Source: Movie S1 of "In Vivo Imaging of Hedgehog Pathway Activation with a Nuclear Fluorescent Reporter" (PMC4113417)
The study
The authors make transgenic zebrafish in which Gli transcription factors, the effectors of Hedgehog (Hh) signalling, drive a nuclear-localised mCherry, and test how well these lines report Hh pathway state in living animals.

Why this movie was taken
It follows the reporter in a live Tg(8xGliBS:mCherry-NLS-Odc1) embryo; no drug or mutation is mentioned. Eight Gli binding sites and a minimal promoter drive mCherry with a nuclear localisation sequence and an Odc1-derived destabilising peptide that speeds its turnover. Bright signal is nuclear mCherry, shown in grey. The last frame also shows tissue outlines resembling transmitted light, while the first looks like fluorescence alone; the paper does not explain this. Single panel, dorsal view, anterior up, midline region between the future sixth and ninth somites. Imaged from 11 to 15 hours post fertilisation, 1 frame per minute (225 frames in the file), played at 30 frames per second. Field of view 180 × 180 µm; no printed clock or scale bar.

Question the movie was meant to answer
When and in which cells around the midline can reporter signal be seen during early somitogenesis, and does its level or position change over time?

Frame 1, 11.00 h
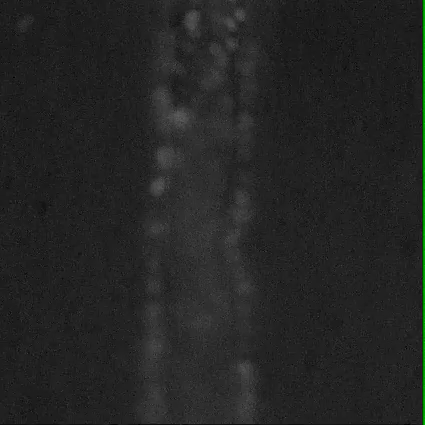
The Hedgehog system of the early trunk midline is already active here, weakly and unevenly. In zebrafish at this stage, the notochord precursors and the floor plate above them secrete Hedgehog ligands. In neighbouring cells, ligand binding to Patched frees Smoothened, which shifts Gli factors toward their activator forms. The best-known mesodermal responders are the adaxial cells, which line both sides of the notochord and become slow muscle; ventral neural cells respond too. Here Gli activators drive nuclear mCherry, and the destabilising peptide lets nuclei dim when transcription falls, though mCherry must mature before it glows, so the signal lags pathway activity.

Two broken, roughly single-file rows of nuclei about 35–40 µm apart carry the reporter. Their position flanking the midline fits adaxial cells beside the notochord. Neighbours differ in brightness, probably because they began responding at different times or lie at different depths. Between the rows most tissue shows only haze, as expected if the notochord mainly sends the signal, but anteriorly a cluster of smaller labelled nuclei lies there, possibly floor plate or other ventral neural cells. The lateral mesoderm is nearly silent, consistent with short-range signalling. The movie will test whether these responders brighten, increase in number or move.

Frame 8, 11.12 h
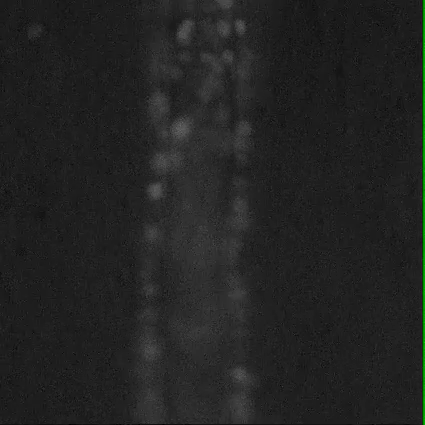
Hedgehog reporter output hardly changes over these seven minutes, but the tissues carrying it are moving. The paired rows keep their spacing and the same nuclei stay brightest, as expected given mCherry's maturation time. A few nuclei look a little crisper, but a small focus shift could do that.

Nuclei across the midline shift posteriorly by a few micrometres, part of which may be embryo drift. Drift alone cannot explain everything: the small medial nuclei at the anterior end and the brightest nucleus just inside one row move about twice as far as many of the adaxial-like nuclei beside them. This slight shear weakly supports the idea that the medial cells belong to a separate layer, probably the overlying neural tissue.

Far to one side, a solitary labelled nucleus moves about 5 µm toward the midline, while both rows drift about 2 µm the opposite way, toward it; the gap to the nearest row narrows by roughly 6–7 µm. Whole-embryo drift cannot move the cell and the rows in opposite directions. The direction fits dorsal convergence, which draws lateral cells toward the midline at this stage, but its identity and why it carries reporter remain unclear.

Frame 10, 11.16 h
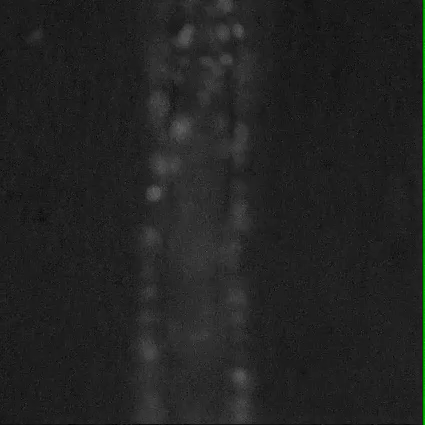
Hedgehog output stays steady over these roughly two minutes: the same adaxial-like nuclei carry the reporter in two rows at unchanged spacing, with no convincing new responder. That is too short to read pathway change through mCherry synthesis and maturation, so small differences in sharpness more likely come from nuclei shifting in depth.

The tissue keeps creeping posteriorly, by about 1–2 µm in many nuclei, both in the rows and in the anterior medial cluster. The brightest nucleus just inside one row and its anterior row neighbour hardly move, though. Since that bright nucleus earlier outran the row, my suggestion of a separately sliding medial layer is weakened. Individual cells jostling, together with embryo drift, may explain the uneven motion.

The solitary lateral nucleus also shifts slightly posteriorly. It looks more oblique but keeps its brightness, so nothing suggests that it is losing reporter. It makes no clear progress toward the midline, and its convergence remains tentative.

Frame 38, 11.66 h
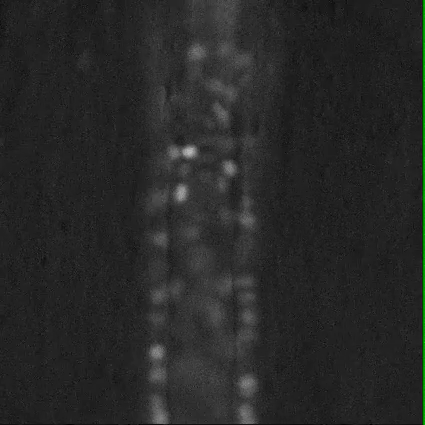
More midline cells now show Hedgehog reporter, but reporter build-up is hard to separate from a change in depth. The adaxial-like rows resolve into distinct nuclei with spacing still near 38 µm, and fainter patches appear between them. Near the anterior cluster, two nuclei just inside one row and another just inside the opposite row become prominent, mostly over about ten minutes around 11.5 h. Such abrupt, widespread sharpening, while more anterior row nuclei blur, suggests a shifting focal plane. Maturing mCherry may add to it.

The medial cells slip posteriorly past the adaxial-like cells: the bright inner nuclei travel about 10–12 µm, against roughly 0–4 µm for trackable posterior row nuclei. This sustained difference revives the sliding-layer idea I had weakened, though tissue tilt could contribute. The medial cells are probably ventral neural, but notochord is not excluded.

The solitary lateral cell moves steadily about 20 µm medially, roughly 17 µm after allowing for the rows' sideways drift, so convergence is now well supported.

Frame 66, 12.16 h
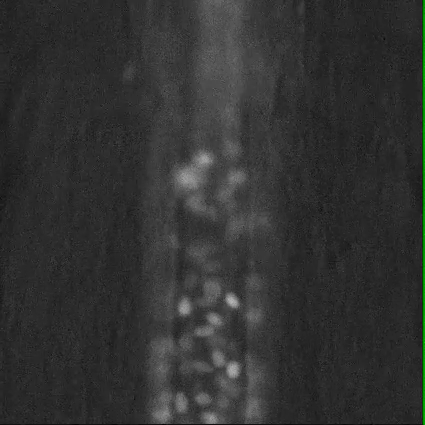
Hedgehog-responding cells now show up across the midline, not only in the flanking rows, but this probably reflects depth more than sudden pathway activation. From about 11.8 h, hazy patches between the rows resolve into small labelled nuclei; meanwhile the adaxial-like rows and anterior cluster blur, as if the focal plane is sweeping posteriorly through tilted tissue. My opening suggestion that the midline was largely silent therefore looks depth-dependent.

The medial nuclei are probably floor plate and neighbouring ventral neural cells, which respond to notochord Hedgehog. Several central ones are elongated across the axis, though, so stacking notochord cells remain possible. Two bright nuclei along the inner edges slip 7–8 µm posteriorly while the adjacent row barely advances, supporting a separately moving layer.

One anterior bright nucleus stretches between about 11.95 and 12.0 h and seems to become two unequal bodies, just as the whole cluster is blurring; overlap with a dimmer neighbour at another depth is at least as likely as division. The solitary lateral cell converges another 17 µm or so relative to the rows.

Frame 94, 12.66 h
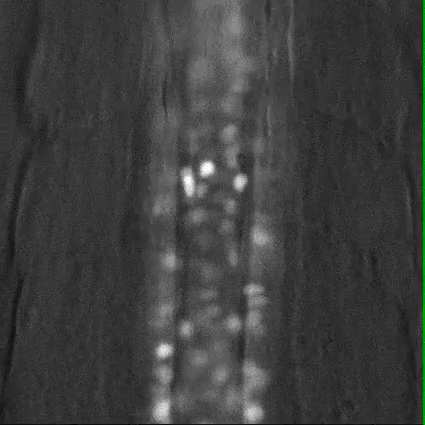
The central midline cells appear to be settling into a stack while the reporter slowly builds up. Up to about 12.5 h, their nuclei change from oblique and scattered to transverse and ladder-like: one moves into line between two others, and another turns from lying along the axis to lying across it. In zebrafish, notochord cells intercalate into such a "stack of coins", so I now favour notochord more than my earlier ventral neural reading for these cells, though a floor plate row could look similar. The paired nuclei along the inner edges are either floor plate or notochord margin cells; they slip about 9 µm posteriorly.

Averaged across the midline, signal above the lateral tissue rises by about a third. Reporter-negative lateral tissue also brightens by about a fifth, so part of this may be imaging rather than Hedgehog output.

At 12.55 h the adaxial-like rows and anterior cluster sharpen together while the central posterior nuclei blur. That speed means a focal jump, not new transcription. The anterior cluster reappears in much the same four-nucleus arrangement as before it blurred, with the nucleus that seemed to divide single and bright again, which favours overlap over division. Two of its nuclei, about 9 µm apart, then close into one elongated profile by 12.66 h, so neighbours here are still rearranging.

The rows remain about 39 µm apart. Lateral tissue shows faint paired transverse lines, possibly somite borders. The solitary converging cell is lost from view after about 12.3 h, as it nears the row, so its fate is unknown.

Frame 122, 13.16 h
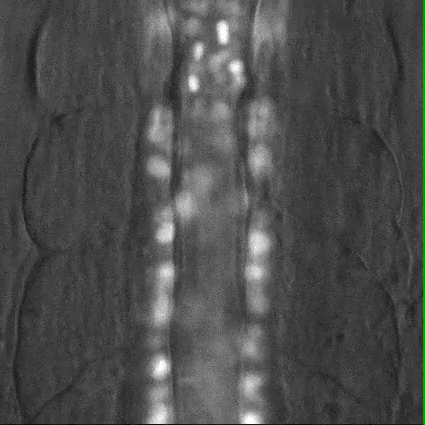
The midline's layered Hedgehog response now shows more clearly, and it argues against my notochord reading. At about 12.82 h, and again near 12.95 h, the focal plane evidently jumps: the adaxial-like rows and somite outlines sharpen while most posterior central nuclei vanish into a hazy, dark-edged band. That band probably is the notochord, a Hedgehog source with little reporter of its own. The earlier central nuclei therefore more likely lay dorsal to it, in floor plate or ventral neural tissue, though their transverse, stacked shape remains unexplained and a few labelled notochord cells are not excluded. Anteriorly, similar small bright nuclei stay sharp, as expected if the tilted plane still cuts the neural layer there.

The rows become nearly continuous, about 38–41 µm apart, chiefly through focus; mean midline signal also rises by about a quarter, but lateral tissue brightens too. Flanking somites, with rounded lateral margins and borders roughly 60 µm apart, remain reporter-negative, supporting short-range signalling.

After 12.82 h, one adaxial-like nucleus near a somite border moves about 9 µm posteriorly, against about 4 µm for the next ones back, while the somite outlines show no matching posterior shift. It is probably moving within its somite, away from the border. A neighbouring inner-edge nucleus travels about 8 µm, so this interval does not show the medial cells sliding past the row.

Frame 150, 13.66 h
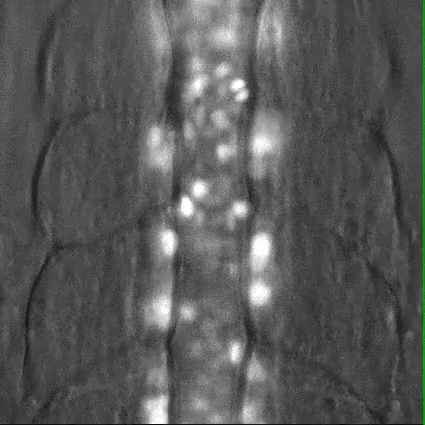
The layered Hedgehog response becomes clearer: small reporter-positive nuclei again appear between the adaxial-like rows, first anteriorly, then progressively farther back between about 13.25 and 13.57 h, while anterior row nuclei blur. That gradual sequence suggests the plane is moving dorsally through a tilted neural layer. It supports floor plate or ventral neural identity, though mCherry accumulation could add to some of the brightening. In the last minute the posterior medial nuclei dim and the anterior row sharpens together, a small focal step back rather than a loss of reporter. Two touching anterior nuclei separate more clearly, but both were already hinted at, so division is not established.

The adaxial-like rows are also becoming grouped by somite. In the best-resolved segment, one side's nearly continuous row parts into an anterior and a posterior group, as a nucleus from between them moves about 12 µm posteriorly to join the rear group. Gaps lie roughly where somite borders reach the midline; the posterior one widens from about 20 to 30 µm on one side as row nuclei behind it move posteriorly. Axis elongation may contribute, as may nuclei leaving focus. Adjacent medial nuclei barely move, so my one-way posterior sliding of the medial layer does not hold generally. Somites remain reporter-negative away from the midline.

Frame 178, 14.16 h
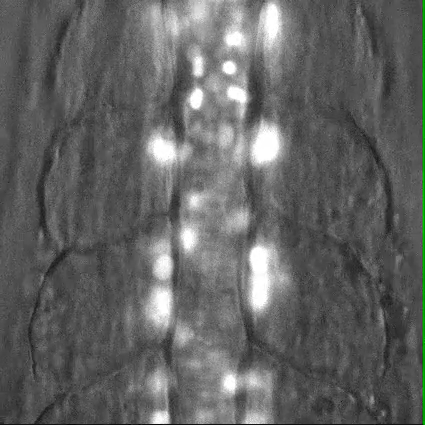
The adaxial-like cells are gathering within their somites. In the best-resolved segment, row nuclei draw together from both ends: on one side the anterior nucleus moves about 10 µm posteriorly while its posterior neighbour shifts slightly anteriorly, closing their spacing from roughly 29 to 16 µm. The opposite pair does the same more weakly. Anteriorly, compact bright clusters already sit near mid-somite. In zebrafish, adaxial cells flatten, interleave and elongate until each spans its somite, and those at the anterior border elongate first, in a posterior direction (PMC3486873), which could carry anterior nuclei back toward mid-somite. That probably explains the wider border gaps better than the axis elongation I proposed, though cell outlines and overlapping depths are unresolved.

Some inner-edge cells also move posteriorly, by about 14 µm for one, most of it after 13.95 h, and nearer 5 µm for its partner across the midline, so medial movement resumes unevenly.

At 13.96 h the anterior medial nuclei abruptly change pattern while those behind blur, evidently a focal jump. No Hedgehog output change can be read there. Lateral somite remains reporter-negative.

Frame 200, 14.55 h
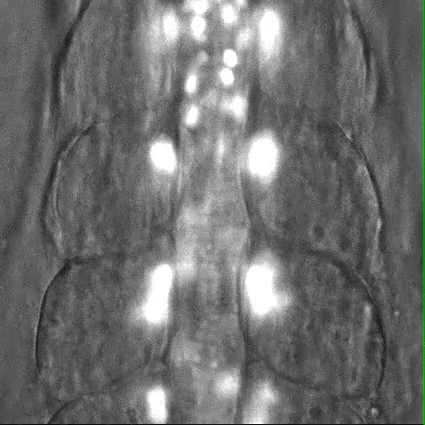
The adaxial-like cells keep compacting within each somite, so the Hedgehog reporter now reads as about one bright cluster per side per segment. In the best-resolved segment, one side's two nuclei merge into a single mass that shortens from about 29 to 25 µm, mainly from its anterior end; the opposite mass shortens similarly, from about 27 to 23 µm. Somite borders drift about 4–5 µm posteriorly, so the anterior nuclei keep pace with or slightly outpace their somite. Intercalation of future slow muscle cells, bringing nuclei into register, probably explains this. The small lateral shoulders could be deeper nuclei; they do not establish outward migration.

Until 14.43 h, one inner-edge cell slides about 11 µm posteriorly, drawing level with a row nucleus that moves only 1–2 µm; two neighbours travel about 5–6 µm. By 14.48 h these medial nuclei abruptly dissolve into a smooth, bordered band while row nuclei stay bright, evidently a focal jump into the probable notochord. Anterior medial nuclei remain sharp, again fitting a tilted, more dorsal neural layer.

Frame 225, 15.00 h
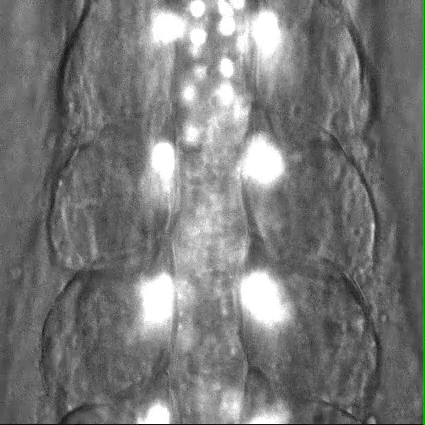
The future slow muscle cells stay gathered in one Hedgehog-responsive cluster per side per segment, but the clusters no longer change in a uniform way. In the best-resolved segment, one side's elongated mass shortens a little further, from about 25 to 22 µm, and widens from roughly 12 to 14 µm; opposite, the lateral shoulder joins the main mass, which broadens from about 14 to 19 µm without shortening. More anteriorly, one cluster more than doubles in width to 14 µm, while another lengthens along the axis from about 13 to 20 µm and stays narrow. Nuclei aligning side by side probably explain the broadening, and a second nucleus entering view or cell elongation could explain the lengthening. Signal is saturated, though, so rising brightness and overlap in depth also enlarge apparent size. Clusters still abut the notochord, so lateral migration is not established.

Somite borders move about 5–7 µm posteriorly and the clusters only 2–4 µm, so the anterior nuclei no longer outpace their somite. Several medial nuclei travel 4–10 µm, little beyond the borders, making tissue elongation or drift a sufficient explanation for much of it. Around 14.8 h medial texture and somite outlines change together, evidently with focus.

Reporter persists near the midline while lateral somite stays negative, consistent with sustained short-range Hedgehog signalling.

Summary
In the zebrafish trunk, the notochord and floor plate are known to secrete Hedgehog. In nearby cells, Smoothened signalling shifts Gli factors toward activators, which here drive nuclear mCherry. At 11.00 h, two dim, broken rows of probable adaxial cells already carried reporter, with smaller labelled nuclei between them anteriorly. By 11.66–12.66 h more medial nuclei were visible, though focal changes explain much of their appearance. I now think most are ventral neural cells above the notochord, although central nuclei that lined up transversely by 12.5 h could include notochord cells.

From about 12.9 h, some adaxial-like nuclei moved away from somite borders, and by 13.7 h the rows were grouped by somite. The nuclei then gathered near mid-somite, forming about one compact cluster per side by 14.55–15.00 h. Elongation and intercalation of future slow muscle cells probably explain this. Row spacing stayed near 40 µm and lateral somite remained largely reporter-negative. Midline signal above the lateral tissue rose almost fivefold, smoothly across focal jumps, but the reporter-negative lateral tissue itself brightened threefold. Accumulating mCherry probably contributes; how much is unclear.

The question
The movie answers partly. Reporter is visible from the first frame (11.00 h), so its onset was missed. It marks paired adaxial-like rows throughout (11.00, 11.66, 12.66 h) and smaller medial nuclei, whose identity is inferred from position and depth. Its measured level rises steadily. Relative to lateral background, however, mean midline signal increases only until about 13.2 h and then stays nearly constant, while individual clusters become saturated, partly because labelled nuclei crowd together. The rising background, focal jumps, mCherry's maturation lag and saturation prevent reading the rate of pathway activation. The cells' arrangement changes clearly: rows become segmental clusters (14.16, 15.00 h) that still abut the notochord. Most lateral mesoderm stays negative, apart from one early solitary cell.

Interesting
First, adaxial-like nuclei come into register progressively: at 14.16 h anterior clusters are already compact while the next segment still has an elongated group. This could be slow muscle maturation following somite age. In the companion movie (13–17 h), such clusters later spread laterally, which supports slow muscle identity. I am fairly confident of the clustering, moderately of its cause. Membrane labelling with 3D tracking would test it; cyclopamine would show whether it needs Hedgehog.

Second, a solitary reporter-positive cell begins nearly 60 µm from the nearest row and converges to within about 13 µm of it before being lost around 12.3 h. It might be an early responder, or have Hedgehog-independent transgene expression. Convergence is well supported, identity unknown. Photoconversion, *ptch2* in situ and Smoothened inhibition would help.

Third, anterior medial nuclei form two columns roughly 13 µm apart at 15.00 h, with weaker signal between. They may be lateral floor plate or neighbouring progenitors flanking a less responsive medial floor plate. The companion movie ends with two regular columns at similar spacing, but earlier it also shows a few thin transverse labelled nuclei at the midline while the slow muscle clusters are in focus, so some reporter in notochord cells is possible. Confidence is low, given shifting focus. Z-stacks with *nkx2.2* and *shha* reporters would test this.

